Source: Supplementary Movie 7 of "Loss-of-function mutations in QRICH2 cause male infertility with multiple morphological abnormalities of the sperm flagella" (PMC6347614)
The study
The authors sequence QRICH2 in infertile men, make mice lacking Qrich2 with CRISPR-Cas9, and examine sperm form, sperm movement and testis proteins in wild-type (WT), heterozygous (Ht) and knock-out mice.

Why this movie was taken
It is the WT half of a pair, to be compared with sperm from Ht mice in Supplementary Movie 6. The sperm come from the cauda epididymis and vas deferens of WT males (the legend gives n = 4 mice). Single panel, greyscale, with no fluorescent marker and no printed labels, clock or scale bar; sperm look bright on a dark grey ground. For the related WT Movie 4, sperm were kept in HTF medium at 37°C for 10 min and filmed on a chamber slide by phase contrast; the same is likely here but is not stated. Frame interval, playback speed and scale are not given. WT identity comes from the file order and supplementary legend.

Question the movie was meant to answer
How many of the sperm in this sample move, and in what way?

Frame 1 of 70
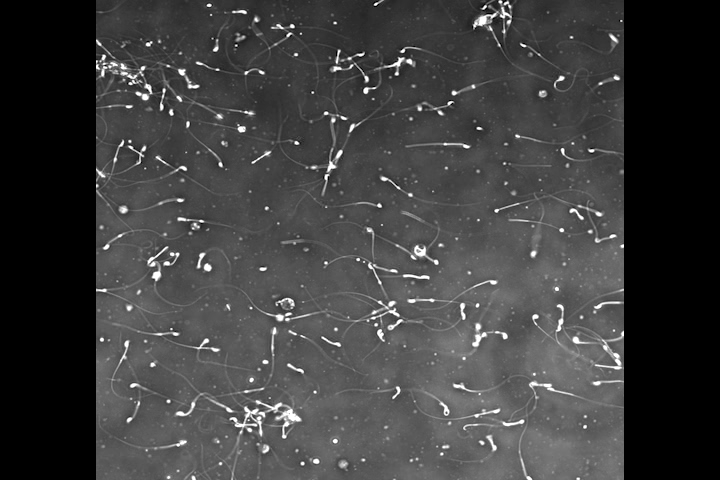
These are mature mouse sperm, each a swimming cell with a compact head, a thick midpiece wrapped in mitochondria and a long, thin principal piece. In sperm generally, dynein motors slide the axoneme's microtubule doublets against one another using ATP, and the structure converts that sliding into bends that travel toward the tail tip. Outer dense fibres and the fibrous sheath stiffen the tail and, in the sheath's case, anchor glycolytic and signalling proteins. Sperm stored in the cauda are largely quiet; dilution into bicarbonate- and calcium-containing medium normally raises cAMP and starts vigorous beating. This WT sample sets the baseline for asking whether losing one Qrich2 copy reduces the number of moving sperm or changes their stroke.

The population looks structurally equipped to swim: many cells carry a bright head and midpiece continuing into a long, faint flagellum, and tails range from nearly straight to strongly curved. Beads partway along some tails are probably retained cytoplasmic droplets. Several sperm are tangled in clumps, which could hinder their progress. Short, apparently tailless pieces may be broken sperm or cells whose tails lie out of focus. Blurred or doubled midpieces hint at beating during exposure, but defocus could explain some, so one frame cannot give the motile fraction.

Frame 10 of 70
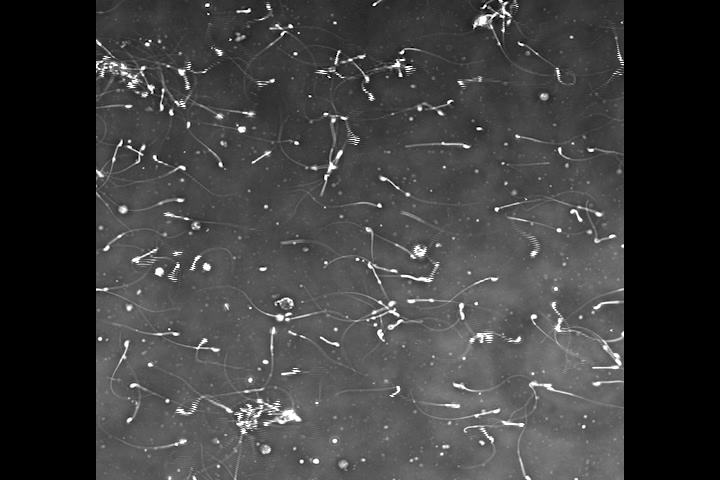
The sample splits into beating and quiet sperm. In the active cells, dynein-driven bends swing the head and midpiece from side to side, and their outlines break into comb-like stripes because the two interlaced video fields catch them at different positions. Many neighbours, including several with complete, straight or gently curved tails, keep the same position and shape, so bulk flow cannot explain the motion.

Beating does not always become travel. One sperm beside a round cell swings and advances head-first by about half a midpiece length, while clumped sperm thrash with little net progress, probably because entangled or stuck parts hold them back. The still cells could be dead, unactivated, or adhering to the slide; the frames cannot separate these.

Some blurred midpieces I had read as possible beating stay unchanged, so those were out of focus. Conversely, one short, seemingly tailless cell moves, which suggests an unseen flagellum.

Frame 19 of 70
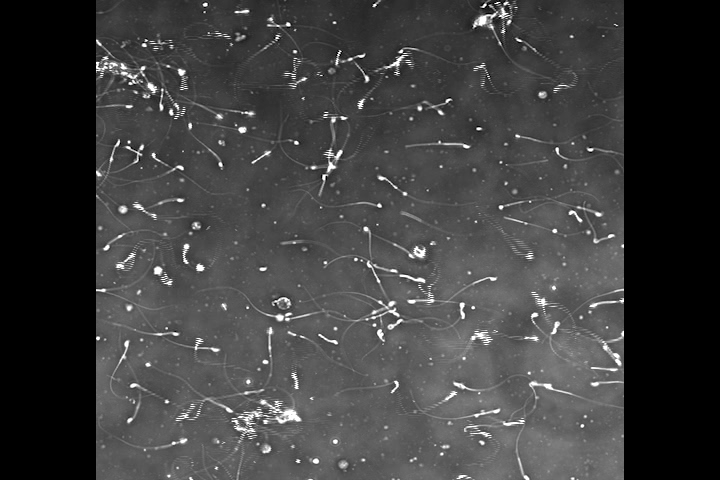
The motile sperm now show several outcomes of the same motor activity. One free cell swims head-first past quiet neighbours by roughly a midpiece length, its midpiece bending first one way and then the other; alternating bends like these let a flagellum push against viscous fluid and travel. The sperm beside the round cell also keeps advancing. Another swims along the forked cluster of quiet sperm, then beats against it with little further progress, so contact probably costs it headway.

Elsewhere, beating produces turning instead: a short cell turns through about a right angle almost on the spot, perhaps pivoting on a stuck or unseen tail. Another sperm, with a visible curved tail, sweeps its midpiece while its head barely moves.

A few cells that looked nearly still at frame 10, including one with a straight midpiece, now swing visibly, so that snapshot undercounted beating cells, through slow or intermittent strokes. Many others remain fixed in place and shape, so even this WT sample is mixed.

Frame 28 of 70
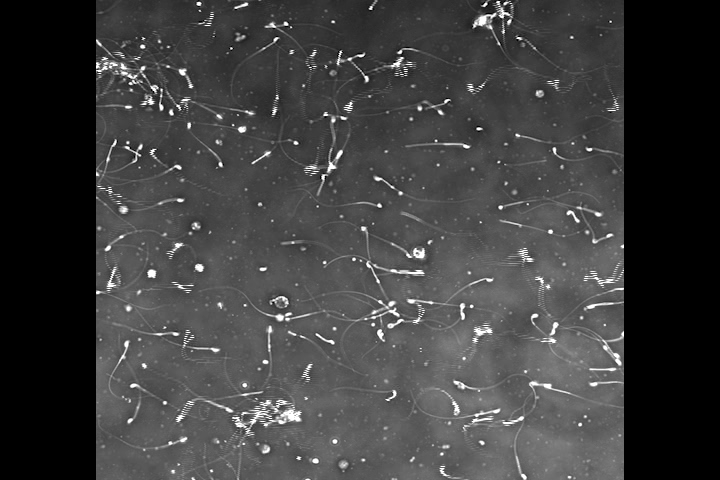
Several WT sperm now convert the beat into clear displacement, and their paths differ. The sperm beside the round cell passes it and nears the field edge. Above, another cell swings from a sideways heading to one at right angles and advances past quiet neighbours with its tail trailing behind, so its flagellum can steer as well as propel.

Other active cells turn instead. Near the bright round bodies, one midpiece rotates through roughly a right angle or more; a lower sperm swings its head around as its tail bends into a near-circle. Such one-sided curvature suggests an asymmetric beat, which in mouse sperm often reflects calcium signalling, but a partly stuck tail could produce it too.

A cell with a sharp outline at frame 19 now swings its head end and ripples its tail, further evidence of intermittent or slow beating. The clumps still thrash in place, and many intact-looking sperm stay motionless apart from slight shared drift.

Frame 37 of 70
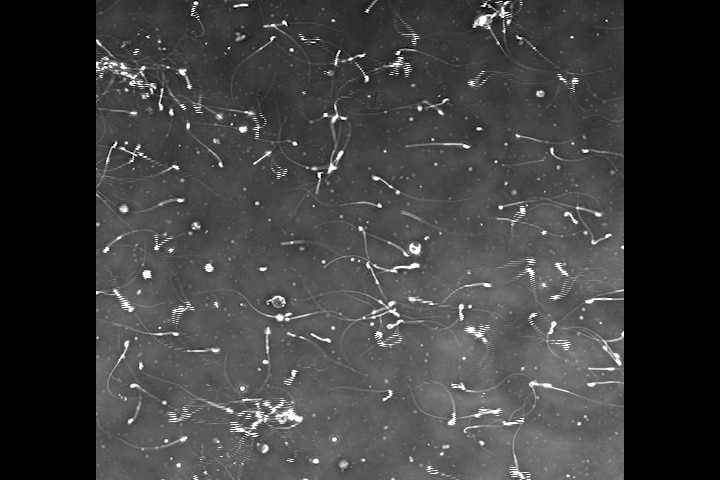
Attachment, more than motor strength, seems to decide which beating WT sperm travel. One free cell near the right side advances by more than one and a half midpiece lengths and crosses a quiet neighbour's midpiece without stopping, its tail trailing behind. Below it, another cell beats just as visibly but its head stays put while its tail sweeps from one side to the other; that head is probably stuck to the glass, as mouse sperm often are in such chambers (PMC4354980), so its dyneins spend ATP without moving it forward.

The sperm that had passed the round cell reaches the field edge and is gone, most likely swum out. The beating cell at the forked cluster also leaves it head-first and now beats a short way off, so that contact was temporary. Meanwhile another free swimmer, coming from beside a large round body, reaches the central cluster and curls against it, still beating.

A few sharply outlined sperm begin to swing, including one at the lower edge. Slow or intermittent beating could explain this, but two near the centre lie where active tails pass and may be shaken passively. Many others remain still.

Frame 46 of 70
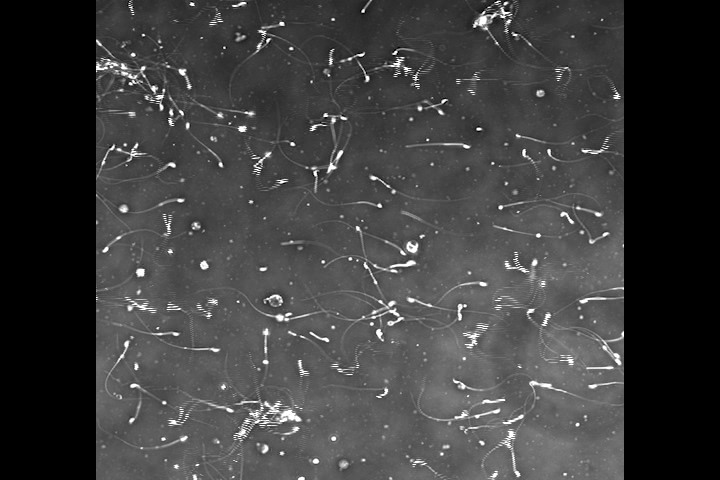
A WT sperm that meets a cluster can swim out again. Beneath the central cluster, the newly arrived cell, curled into a U, opens its bend and swims head-first away by about two midpiece lengths, its tail undulating behind; the quiet cluster stays. It beats throughout its stay, so contact delayed it without switching its motor off. Loose, reversible attachment of this kind is known from other mouse sperm (PMC4354980).

The swimmer that had crossed a neighbour's midpiece passes a second quiet sperm and travels on by about two midpiece lengths. As it passes, a nearby quiet sperm shakes briefly, then settles sharply outlined, favouring passive disturbance over a beat of its own there.

The lower cell with the near-circular tail opens its curve and swings alongside adjacent sperm, so its strong bend was not fixed. By contrast, a bent cell between this group and the cluster beats continuously without leaving, consistent with attachment. Many intact-looking WT sperm remain still.

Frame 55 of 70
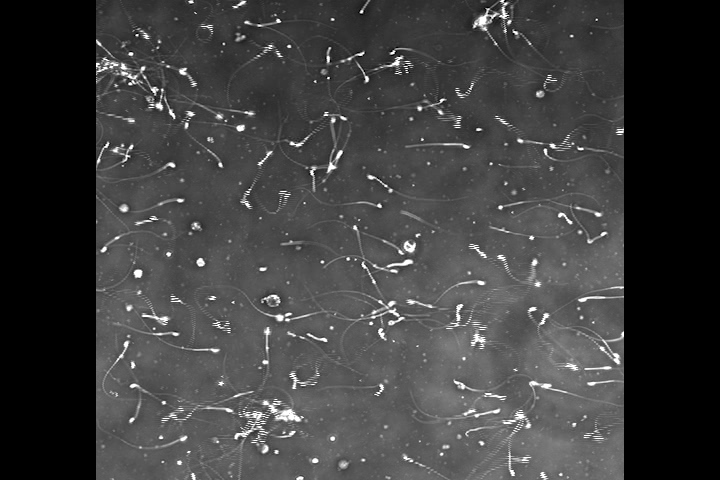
Contact slows WT sperm without necessarily stopping them, and the driving force is clearly the swimmer's own. The same free cell that has been crossing its neighbours reaches the head of a straight, quiet sperm, lingers there for about four frames while still swinging, then passes head-first with its tail trailing; it covers about one and a half midpiece lengths, less than in the interval before. The quiet cell is nudged slightly but does not start beating, and a neighbour's head shakes briefly before sharpening again, which further supports passive disturbance. Another active cell swims about two midpiece lengths, straight across a crossed quiet pair that stays behind.

The sperm that left the central cluster travels on by more than a midpiece length, straightening and re-bending as it goes, until it meets a cell that beats in place above the lower clump. Its axoneme therefore opens and re-forms deep bends while swimming, so its earlier U was not a fixed tail defect. A different cell, beside a round body, alternately straightens its tail and coils it into a tight loop, turning with little progress. Its tail seems to be held near the tip of a quiet sperm's tail, so partial attachment is likely, perhaps together with an asymmetric beat.

Clumped cells still thrash in place, and many intact-looking sperm remain still.

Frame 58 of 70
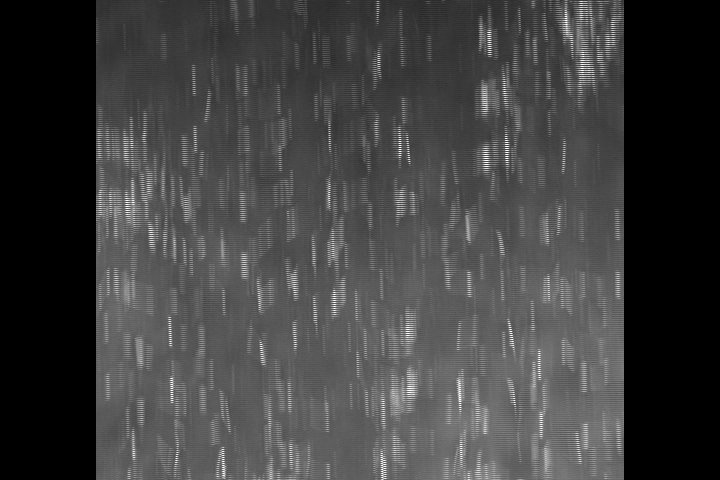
The WT sperm did not suddenly all become motile. The whole chamber is being moved to another area, so this moment says nothing about beating. Quiet sperm, clumps, round bodies and debris first double together, then smear into long parallel streaks; flagella could not drive debris and motionless cells in one shared direction. Stuck and free cells are carried along alike, so the shift does not reveal which were attached. The comb-like outlines I used as evidence of beating are not valid here.

Just before the move, the population was still mixed. Between the central cluster and the lower clump, the swimmer that had left the cluster met a cell beating in place; their midpieces overlapped as a ring and then crossed as a fork while both kept re-bending, and straight and clustered neighbours stayed sharp. Motility has to be judged afresh once the view settles.

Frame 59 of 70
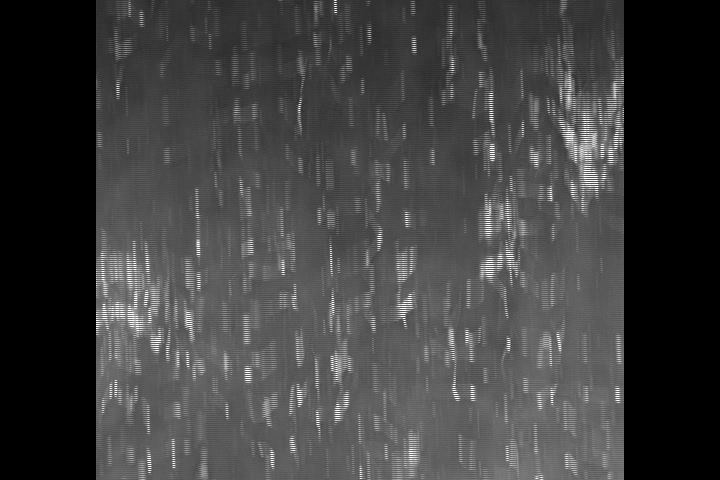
The WT sperm are still being carried passively as the chamber moves. Single cells, round bodies and two large clumps all shift in the same direction by about the same distance, so no beating or swimming can be scored. The streaks are somewhat shorter than before, suggesting the move is slowing.

Much of the view still holds cells seen before the move: the compact cluster and the clump on the far side are the ones present since the first frame, carried further into the field. What is new is a dense clump, previously cut off by the field edge, that now lies mostly in view, with elongated cells converging on a bright core like a fan. It keeps its place relative to neighbouring cells. Such clumps are probably sperm not yet dispersed from the thick cauda contents, or stuck together by their surfaces; smearing hides whether heads or tails meet in the core. Because clumped cells are hard to count and can beat without travelling, the motile fraction will depend partly on which area is sampled.

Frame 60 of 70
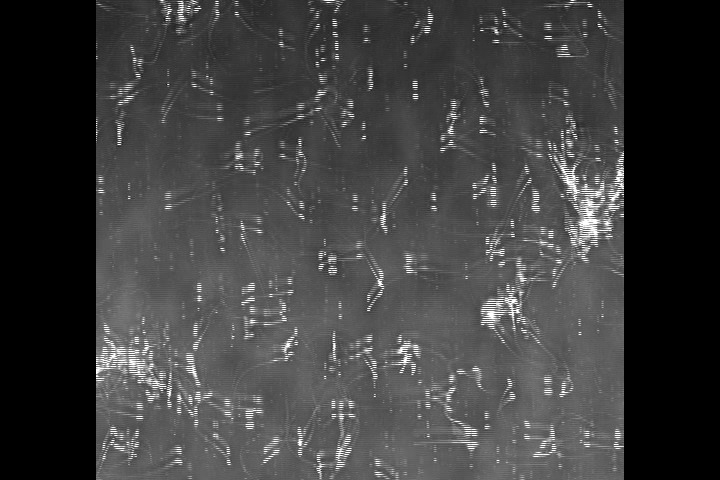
The WT sperm are still being carried passively. Both large clumps, the compact cluster between them and the single cells shift together in the same direction as before, so nothing here can be scored as swimming. Smearing has mostly given way to paired outlines displaced along that same direction, which supports the view that the chamber is slowing. For now, doubled outlines still reflect the move rather than beating.

The cells around and below the compact cluster are those watched before the move, still in their old arrangement. The newly exposed part again holds sperm that look structurally complete: thin flagella reappear behind many midpieces, some nearly straight, others curved or looped. One central cell is sharply angled about a midpiece length behind its head, near where midpiece and principal piece should join. A single shape cannot show whether that angle is a passing bend or a fixed one.

The fan-like clump resolves into separate thick, elongated cell parts, probably midpieces, meeting at the core, with fine tails curving around it. This fits whole sperm held together rather than debris, although what joins them remains hidden.

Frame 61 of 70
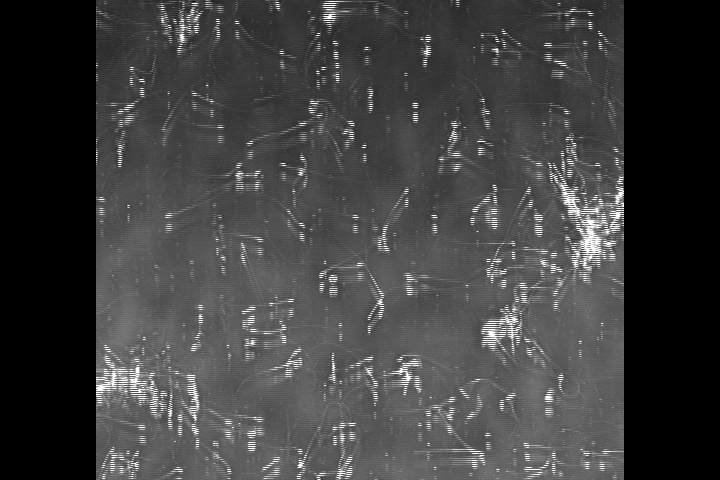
Although the chamber is still carrying every WT sperm along, some flagella reveal their own beating because they change shape within the shared shift. Translation can displace or double an outline, but it should not re-bend one cell while its neighbours keep their form. In the lower part of the field, a sperm that formed a deep S now has its curves rearranged, consistent with bends moving along its tail, and a nearby midpiece swings to a new angle. Beside the round body below the compact cluster, a single sperm coils from a nearly straight line into a ring. It is the cell that pivoted there before the move, with its tail apparently held near the tip of a quiet cluster sperm's tail, so being held has not stopped its motor.

The sharply angled central cell keeps its bend, as do many straight neighbours and the framework of the fan-like clump. That fits quiet cells, but one interval cannot separate a fixed bend from a pause. Old and newly exposed parts of the view therefore both look mixed; forward progress and the motile fraction cannot yet be judged.

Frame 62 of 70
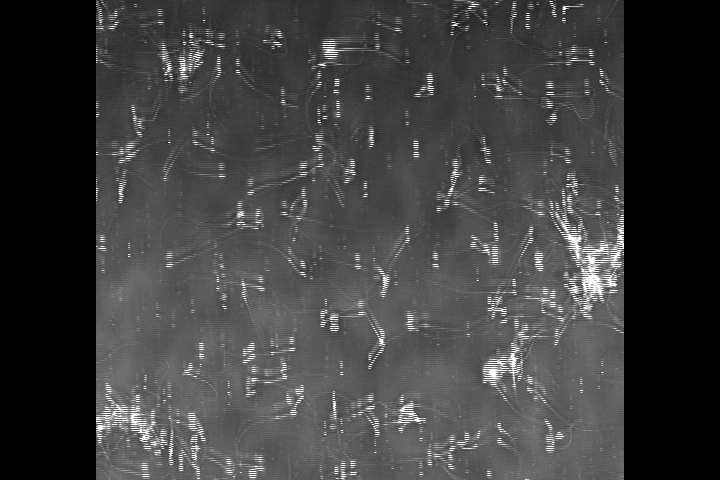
Several WT sperm keep beating while the chamber carries the whole field along, because their tails or midpieces re-bend against neighbours that move only with the shared shift. The clearest is a cell beside a round body above the compact cluster: its arched arm folds to the opposite slant while the round body just translates. Dynein sliding that alternates between the two sides of the axoneme would produce such a reversal. The lower S-shaped sperm is rearranged again into a shallower wave, and the sperm pivoting below the compact cluster opens its ring and swings its head toward the round body. These further changes strengthen the reading that both free and held cells remain active.

The sharply angled central cell keeps its bend through a second interval, making a fixed bend or a quiet flagellum more likely than a passing wave. A straight sperm near it also holds its line, although something bends at its lower end. The main fan of the clump keeps its form. The field is still mixed, and net swimming cannot yet be judged.

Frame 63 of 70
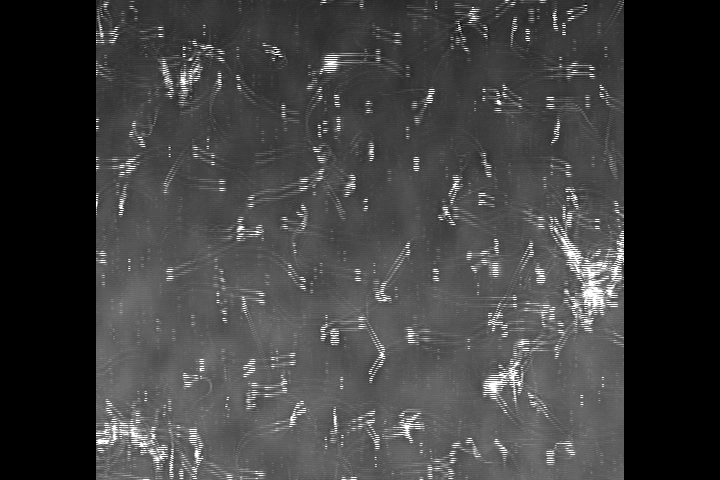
The clearest new sign of motor activity is that bends now repeat or reverse, as a cyclic beat would require and passive carriage would not. The sperm pivoting below the compact cluster, which had opened, coils over again while the cluster only shares the drift. Beside the round body above, the arm that had folded to one slant swings back toward the other. Near the centre, the straight midpiece keeps its position while its lower end straightens and folds sideways again, consistent with a pivot around a held part or a second cell meeting it there. Alternating dynein activity on opposite sides of the axoneme probably drives all three.

The lower S-shaped sperm and its short neighbour also change pose again, although overlapping tails blur the details.

The sharply angled cell keeps its bend through a third interval, as do the fan's main arms, so a fixed or quiet shape gains support. The chamber is still moving, so beating can be recognised here but swimming cannot.

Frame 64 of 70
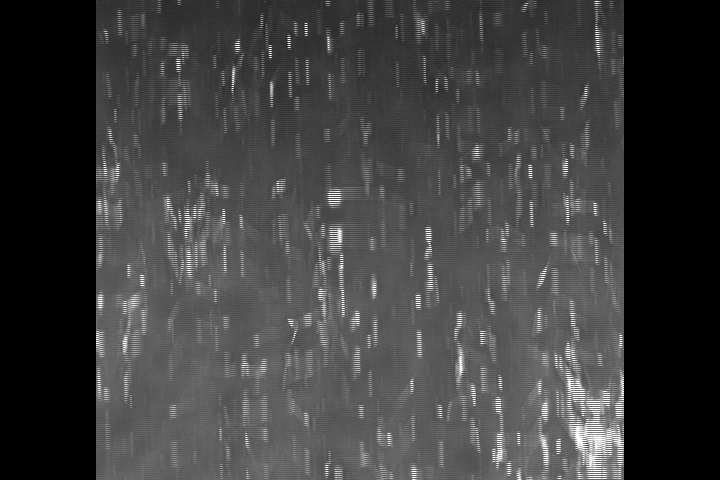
The WT sperm are carried passively again, much faster than over the last few intervals, so neither beating nor swimming can be scored. The fan-like clump, the smaller clump across the field, the round body and the single cells all shift together by several midpiece lengths, and their outlines smear into parallel streaks. Flagella could not drive active cells, quiet cells and debris equally in one direction. The slowing I noted at frames 59–60 was therefore only a lull, and the chamber move has resumed.

Both clumps still in view keep their spread of arms through the shift, so their sperm stay together. This says little about how firmly they are joined, because cells carried along with their fluid probably feel little shear.

The compact cluster and the sperm pivoting below it have left the field, and the sharply angled cell can no longer be resolved, so whether its bend is fixed stays open. Fresh sperm are entering, but their motility cannot be judged until the view settles.

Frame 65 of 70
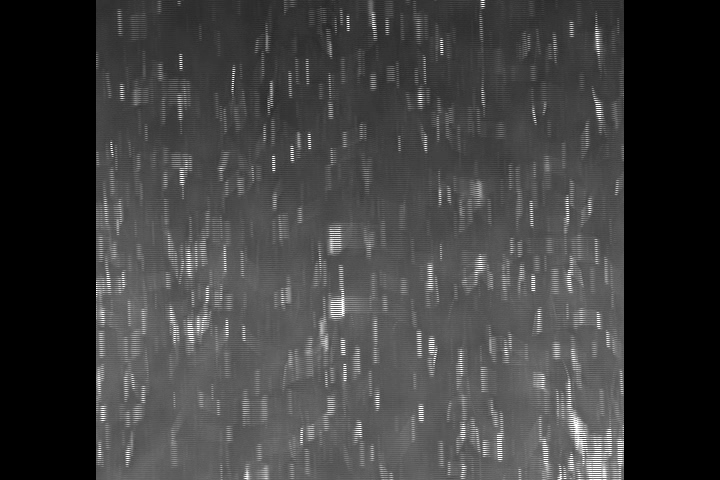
The WT sperm are still being carried passively, now faster, so this interval gives no information about beating or swimming. Single sperm, the round body and both clumps shift in one shared direction, and the paired outlines of the round body lie almost twice as far apart as before. Because nearly every cell is recorded twice during the move, the apparent crowding overstates how many sperm are present.

The smaller clump keeps its splayed arms as it is carried, so its sperm remain grouped at this higher speed. That still does not measure how strongly they adhere, since cells and fluid probably move together. The dense fan-like clump is mostly leaving the field, while single, elongated cells enter from the opposite side. These newcomers widen the WT sample, but their motility cannot be scored until the chamber stops.

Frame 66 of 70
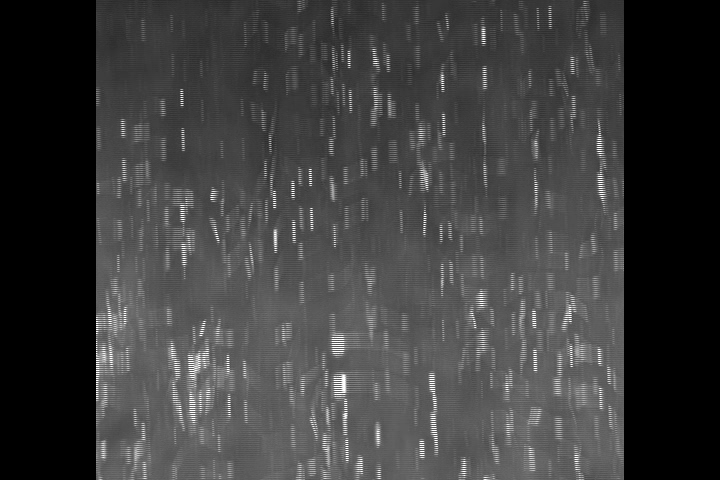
The WT sperm are still being carried passively, but the move is slowing: the round body's paired outlines now lie only a little over half as far apart as before. Single cells, the round body and the smaller clump continue in the same shared direction, so forward swimming cannot be scored. The earlier lull proved temporary, so this slowing need not mean the chamber is about to stop.

The smaller clump keeps its splayed arms, so its sperm remain together through both the fast phase and the slowing. The dense fan-like clump has left, leaving mostly dispersed cells in view.

Most paired outlines match in angle, as passive carriage predicts. A few slender cells, including one above the clump, show copies that differ in tilt or length. Flagellar beating between the two video fields could cause this, but overlap with neighbours could too, so these cells are only candidates for active motility.

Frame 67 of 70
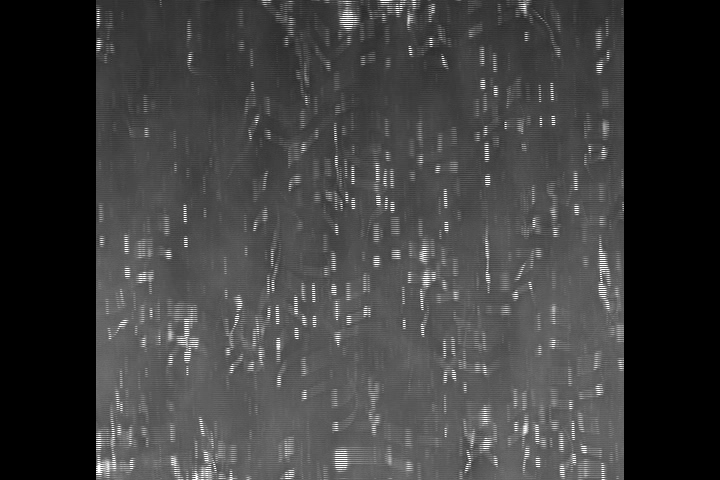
The WT sperm are still being carried passively, but more slowly: the two field copies of most cells now lie about two-thirds as far apart as before, and fine, curved flagella reappear behind several midpieces. Swimming still cannot be scored.

One of the candidates gains support as an active cell. Above the smaller clump, slender cells that leaned one way now lean the other, one of them drawn into a shallow S, while a long upright sperm beside them keeps its shape and place through the same shift. Dynein-driven bending would re-shape one cell in this way and passive carriage would not, although cells overlap here. Short upright bars cannot serve as quiet controls, because round particles and heads are drawn out into the same shape by the move.

The smaller clump has reached the field edge and is partly cut off, while a bright group beside another round body enters from the opposite side. This new area again mixes straight, angled and curved sperm, but shape alone cannot show which of them beat.

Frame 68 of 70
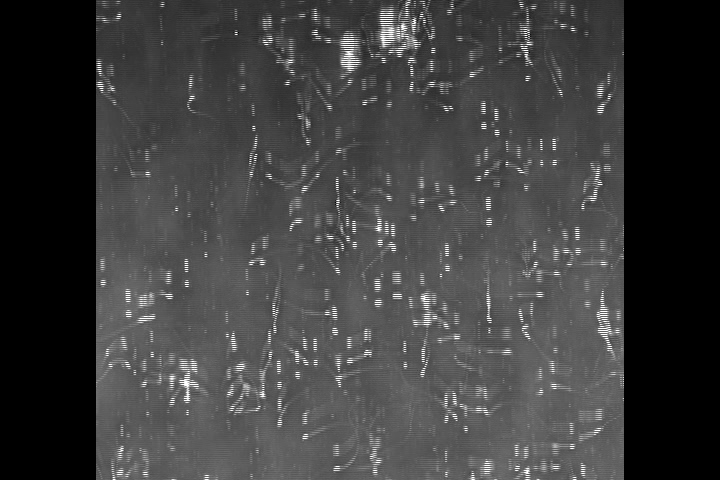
The WT sperm are still being carried passively, but the move is slowing further. The two copies of a pair of round particles, each drawn into a short upright bar by the move, lie only about two-thirds as far apart as before, and long tails now emerge behind many midpieces. Swimming still cannot be scored.

Against this slower drift, one cell stands out as active. On the side of the field beside a long straight sperm, a midpiece that leaned one way now leans the other, with its tail trailing off in a new direction, while the straight neighbour keeps its line. Alternating dynein sliding would produce such a reversal; a copy mismatch from the move is unlikely, since the neighbour shows none.

The straight neighbour's steady shape is consistent with a quiet cell. The group entering beside the round bodies resolves into many crossing, wavy tails, suggesting another entangled cluster rather than debris; whether its sperm beat remains open. The smaller clump has left the field.

